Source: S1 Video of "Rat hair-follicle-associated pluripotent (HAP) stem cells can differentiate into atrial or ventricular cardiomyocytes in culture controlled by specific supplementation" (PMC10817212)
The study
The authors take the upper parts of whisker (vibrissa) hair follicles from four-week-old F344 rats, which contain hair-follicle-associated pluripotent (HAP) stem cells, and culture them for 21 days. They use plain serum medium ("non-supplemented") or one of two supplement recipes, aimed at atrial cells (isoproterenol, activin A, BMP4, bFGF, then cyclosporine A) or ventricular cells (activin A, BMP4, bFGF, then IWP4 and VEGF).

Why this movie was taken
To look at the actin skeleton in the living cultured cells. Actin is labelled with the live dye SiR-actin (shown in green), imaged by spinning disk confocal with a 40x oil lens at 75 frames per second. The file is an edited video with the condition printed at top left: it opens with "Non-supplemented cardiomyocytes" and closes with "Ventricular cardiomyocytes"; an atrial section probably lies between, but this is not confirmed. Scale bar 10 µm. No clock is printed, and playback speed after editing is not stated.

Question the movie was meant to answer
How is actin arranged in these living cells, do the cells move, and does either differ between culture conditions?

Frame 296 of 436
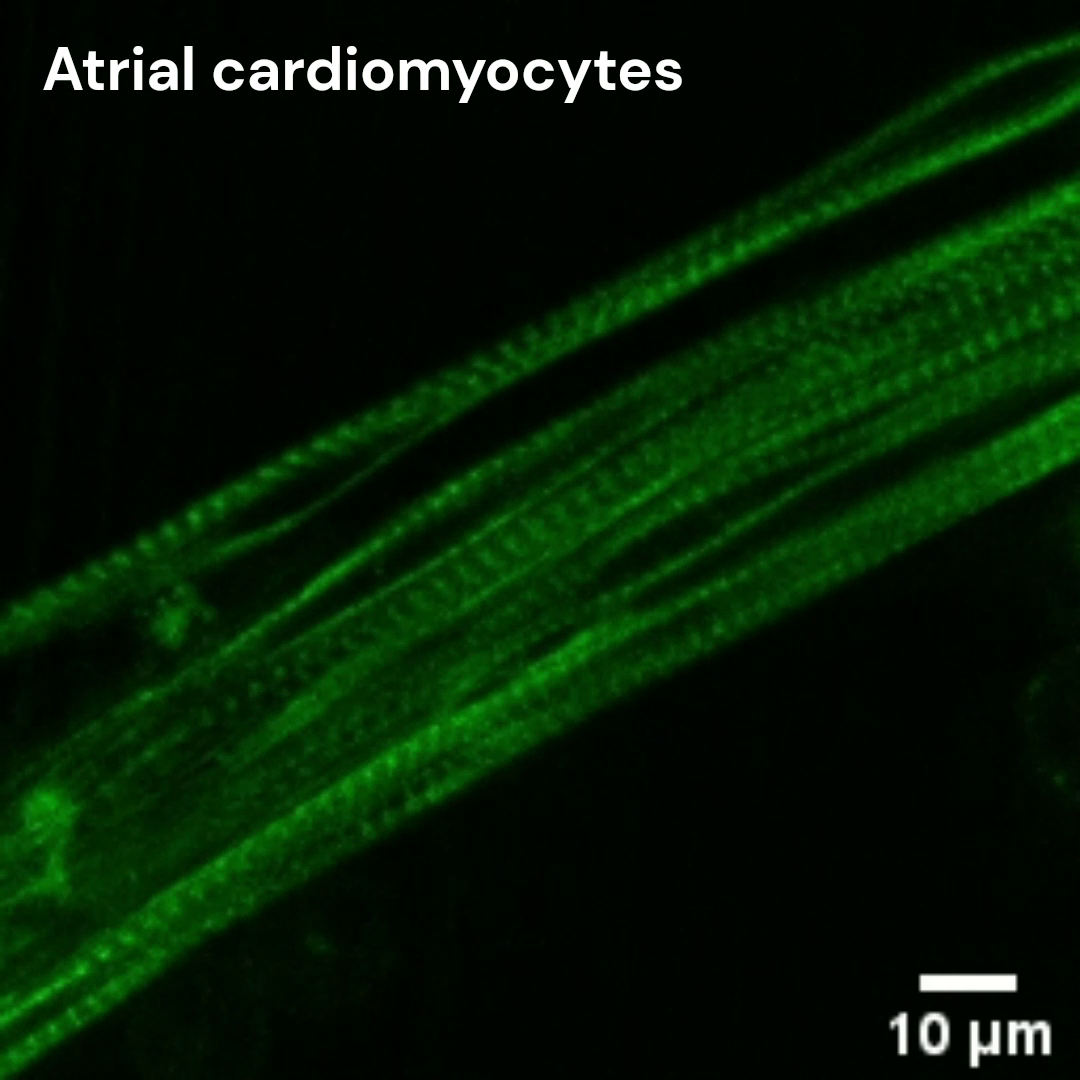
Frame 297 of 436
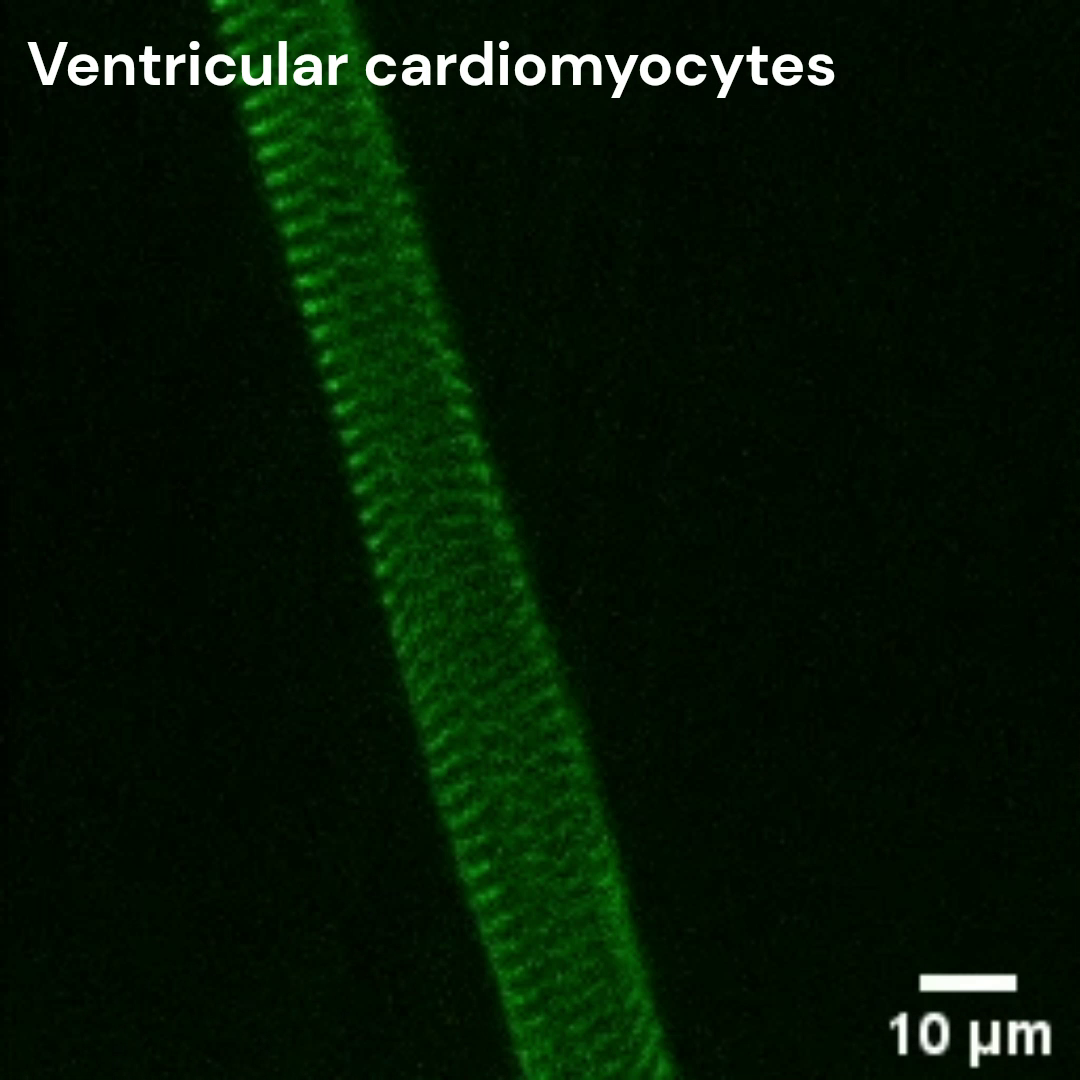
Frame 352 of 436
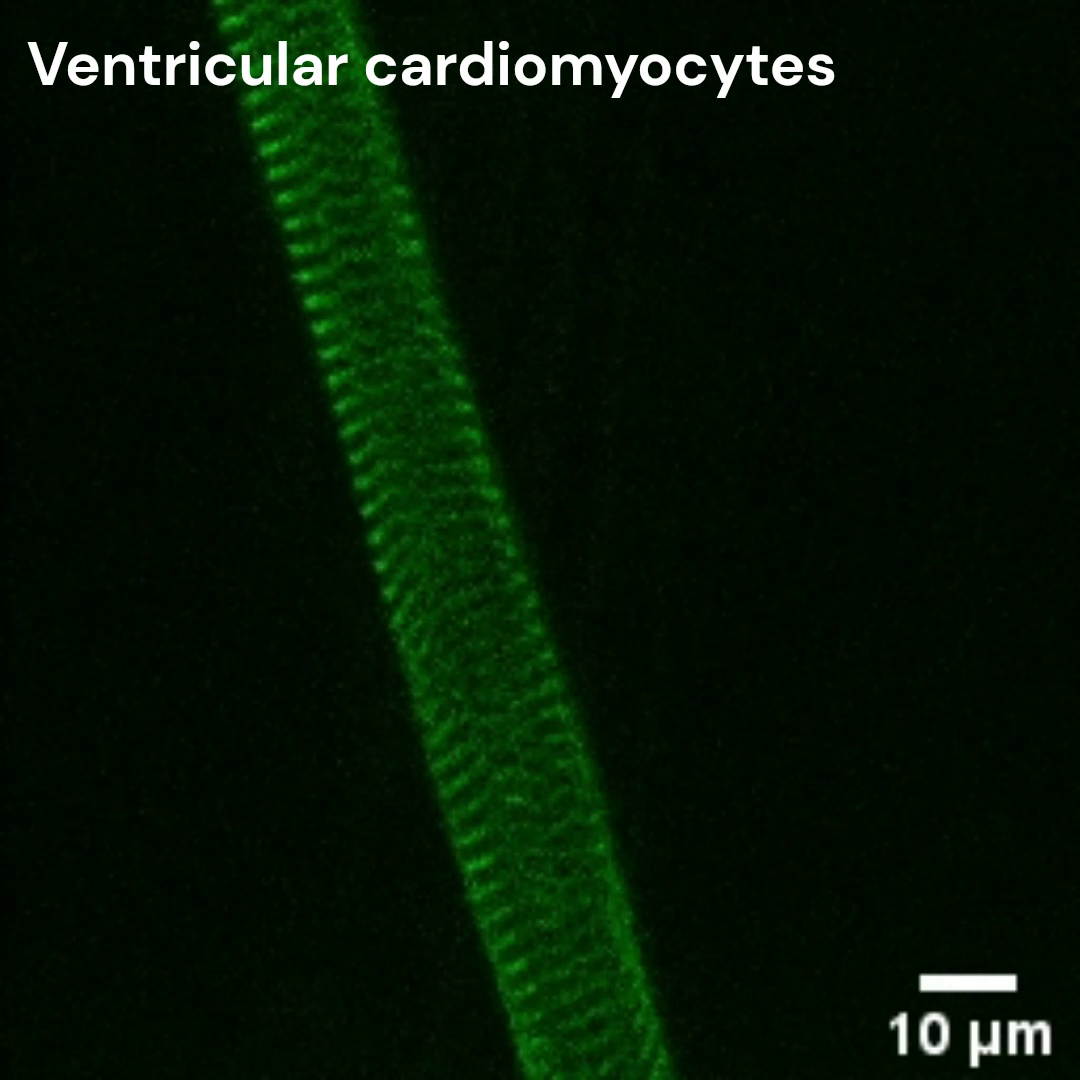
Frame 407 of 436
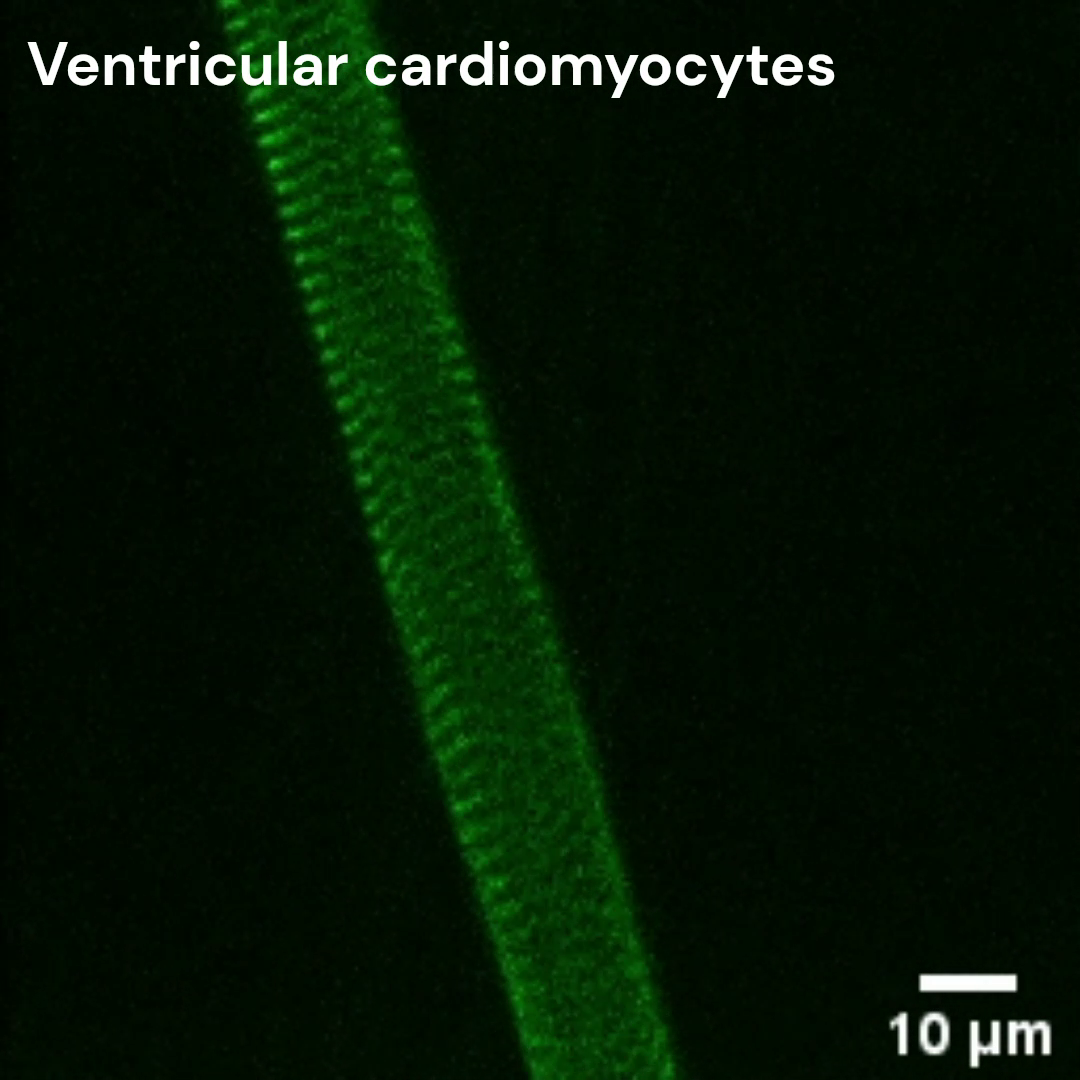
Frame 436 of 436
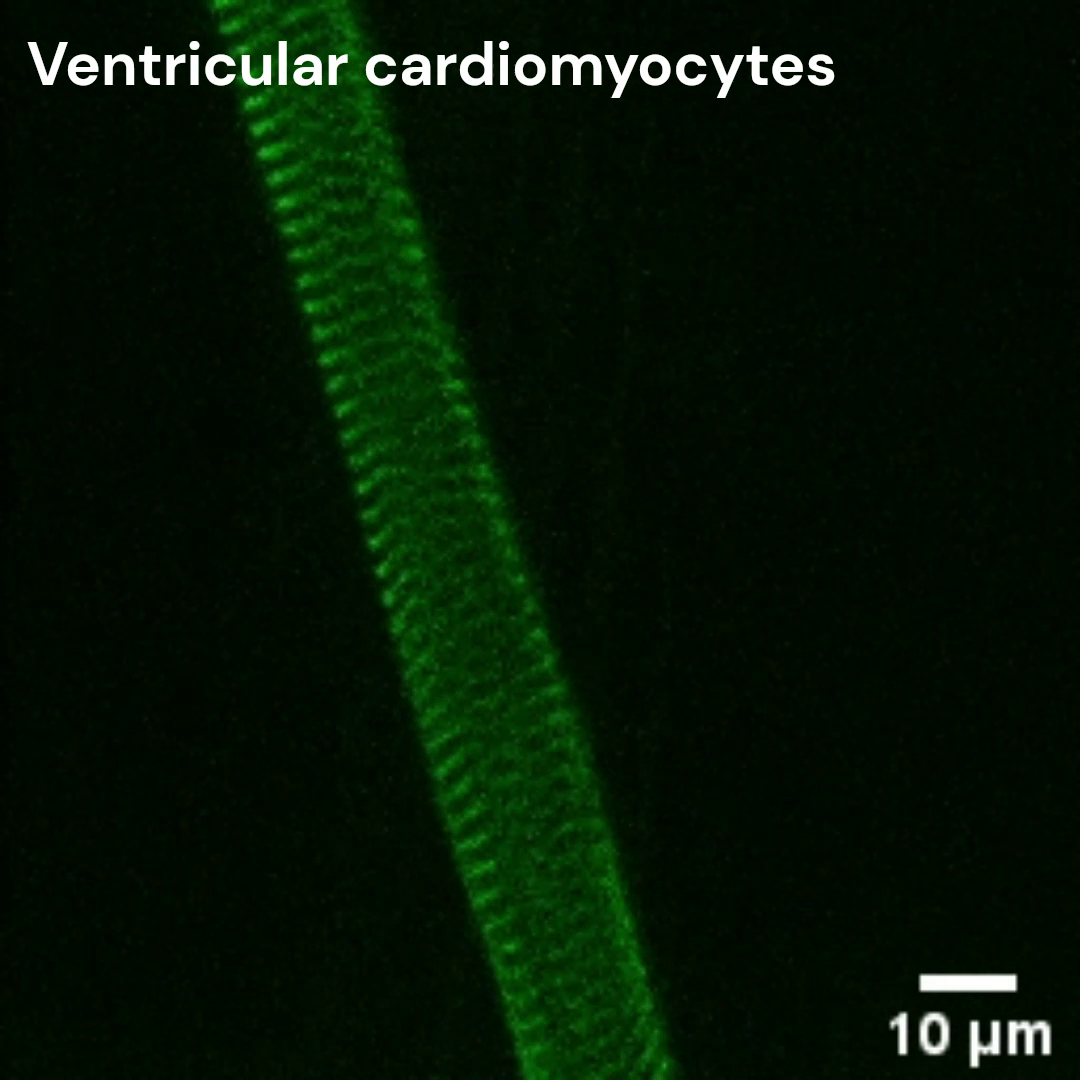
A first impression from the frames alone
The strand labelled ventricular has the geometry of a skeletal myotube. It runs more than 110 µm at roughly constant width without a visible end, branch or intercalated disc. Cross-bands are near 2.8 µm at rest, longer than usual for cardiomyocytes, and firing is irregular with near-equal amplitude. Bands are strongest at the margins with a dimmer core, which would also fit a tube of peripheral myofibrils around central nuclei. Whisker pads contain muscle that could contribute myogenic cells, and follicle stem cells may themselves make muscle. Stretch, an in-series file of cardiomyocytes or a scale-bar error could explain parts of this.

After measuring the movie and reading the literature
"Heart" strand may be a skeletal muscle tube
One twitching strand grown from rat whisker follicles and labelled a ventricular heart cell has the shape and long band spacing of a skeletal muscle tube, and the paper's stained images show tubes with rows of nuclei, but the tests that would separate heart from skeletal muscle were not reported and cannot be done on the movie.

No test of identity could be run on this movie: it has one label, no nuclei and no membranes. What follows is geometry and behaviour of one strand; skeletal identity is inferred.

The first reader's observation holds. With the printed bar, about 120 µm of the strand is visible, 14.6-16.9 µm wide, with no end, branch or transverse border in a straightened average. Bands rest 2.86-2.94 µm apart and close to about 2.65 µm in 3 of 3 twitches, while the strand thickens. The core is dimmer, but bands cross it. The lower part relaxes 2-3 frames before the upper and overshoots in 3 of 3 twitches. That is compatible with uneven relaxation of one fibre, but also with two cells in series.

Heart muscle rarely rests at this length (established knowledge). Two of four atrial lanes gave 2.89 and 3.01 µm; two weaker ones gave 2.74 and 2.45 µm.

The strongest support comes from the paper's own Fig 2c. Of five tubes I could trace by eye, four carry about four or more nuclei in file, as myotubes do, and the thinnest none. Without a membrane stain, cells in series are not excluded. Fig 3a, separately calibrated, gives about 2.4 µm over nine intervals by hand, so a scale error down to 1.9 µm is unlikely. The authors report that intervening plates were not visible by electron microscopy. In S2 Video, two ventricular groups slide in phase over 9 and 10 beats, the lag falling from 8 to 3 frames. Separate islands of heart cells would do the same, and in the atrial section 194 of 216 active blocks beat together, as coupled heart cells should.

Cardiac troponins, both myosin light chains and β-catenin speak for heart cells. They are not decisive: tissue from skeletal-muscle-derived cells beats and carries cTnI, cTnT and Cx43, the nearest paper I opened. MLC2a remains unexplained. Long spacing is not a skeletal signature either, since cultured human myotubes averaged 2.11 µm.

A muscle source is close by: striated fibres insert on the whisker capsule, and follicles were plucked and trimmed by forceps. Nothing here traces the cells.

The paper neither measures this geometry nor reports a skeletal test in the text I read. What is new is only the application of a known caution to these cultures. I give skeletal or hybrid identity of this strand 0.6, in-series cardiomyocytes 0.3, and the wider case, including attached muscle precursors as source, 0.4. Nuclei within one membrane, myogenin and skeletal troponin on one strand would decide.

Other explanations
1. True cardiomyocytes in series under stretch (about 0.3). For: cardiac markers, β-catenin patches, lower part relaxing 2-3 frames early in 3 of 3 twitches, coordinated beating in S2 atrial. Against: no border seen over 120 µm, intervening plates absent by EM, nuclear files, resting spacing above the usual cardiac 1.8-2.3 µm (established knowledge). Not excluded.
2. Scale-bar error alone (under 0.05 as a full explanation). 1.9 µm would need about 35%. Fig 3a (about 2.4 µm) and EM panel g (about 2.4-2.5 µm, by eye) are separately calibrated. An error of 15-20% cannot be excluded, and fixation shrinkage confuses this. The native-pixel test was inconclusive.
3. Hybrid cardiac/skeletal fibre, as in a check: inside the preferred reading and not separable here.
4. Origin: carried-over satellite cells or real differentiation of follicle stem cells. Untested either way.
5. Irregular firing as an identity clue: weak (2 intervals); immature cardiomyocytes can be irregular, and the atrial strands beat every 14-18 frames with the same long spacing in 2 of 4 lanes.

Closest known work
Nearest: PMC3984572 (opened at passages). Human skeletal-muscle-derived cells make spontaneously beating tissue with cTnI, cTnT and Cx43 together with skeletal fast myosin and MyoD. Same: cardiac markers plus beating do not exclude skeletal cells. Differs: muscle source known, human, 3D gel. Left as new: only the application to one HAP-culture strand, with its measured spacing and twitch, and the rereading of Fig 2c.
PMC5760720 (opened at passages): spontaneously contracting striated myotubes with 7-10 nuclei; bundles about 15 µm diameter; triad near a Z-line. Differs: sarcomere 2.11 µm, shorter than here.
PMC13648872 (opened at passages): cTnT re-expressed in diseased skeletal muscle.
PMC9599752 (opened at passages): striated muscle inserts on the whisker capsule; bears on possible source only.
PMC6090567 (abstract only): myoblast outgrowth from muscle explants on Matrigel, high serum, bFGF.
PMC7810870 and PMC5290532 (abstracts only): beating cardiomyocyte-like cells from adipose tissue.
No paper found proposing this for HAP cultures; 10 searches of open-access titles and abstracts.

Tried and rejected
Axial displacement by correlation: lost lock in twitches; replaced by spacing spectra.
2D tile spectra: false values on the ventricular strand (median 3.51 µm). In the atrial section median 2.72 µm, IQR 2.59-2.76, with some tiles at about 2.0 µm at odd angles.
Native pixel size from noise: no decisive cutoff.
First S2 clustering contaminated by the label; redone with it cropped.
Independent twitching of atrial strands in S1: not shown; they mostly twitch together and the boxes may overlap.
S2 non-supplemented: motion too weak to interpret.
Irregular firing as a skeletal marker: rejected as weak.
Dropped after checking: uniform shortening along the strand, and supplements acting only on myosin light chain.

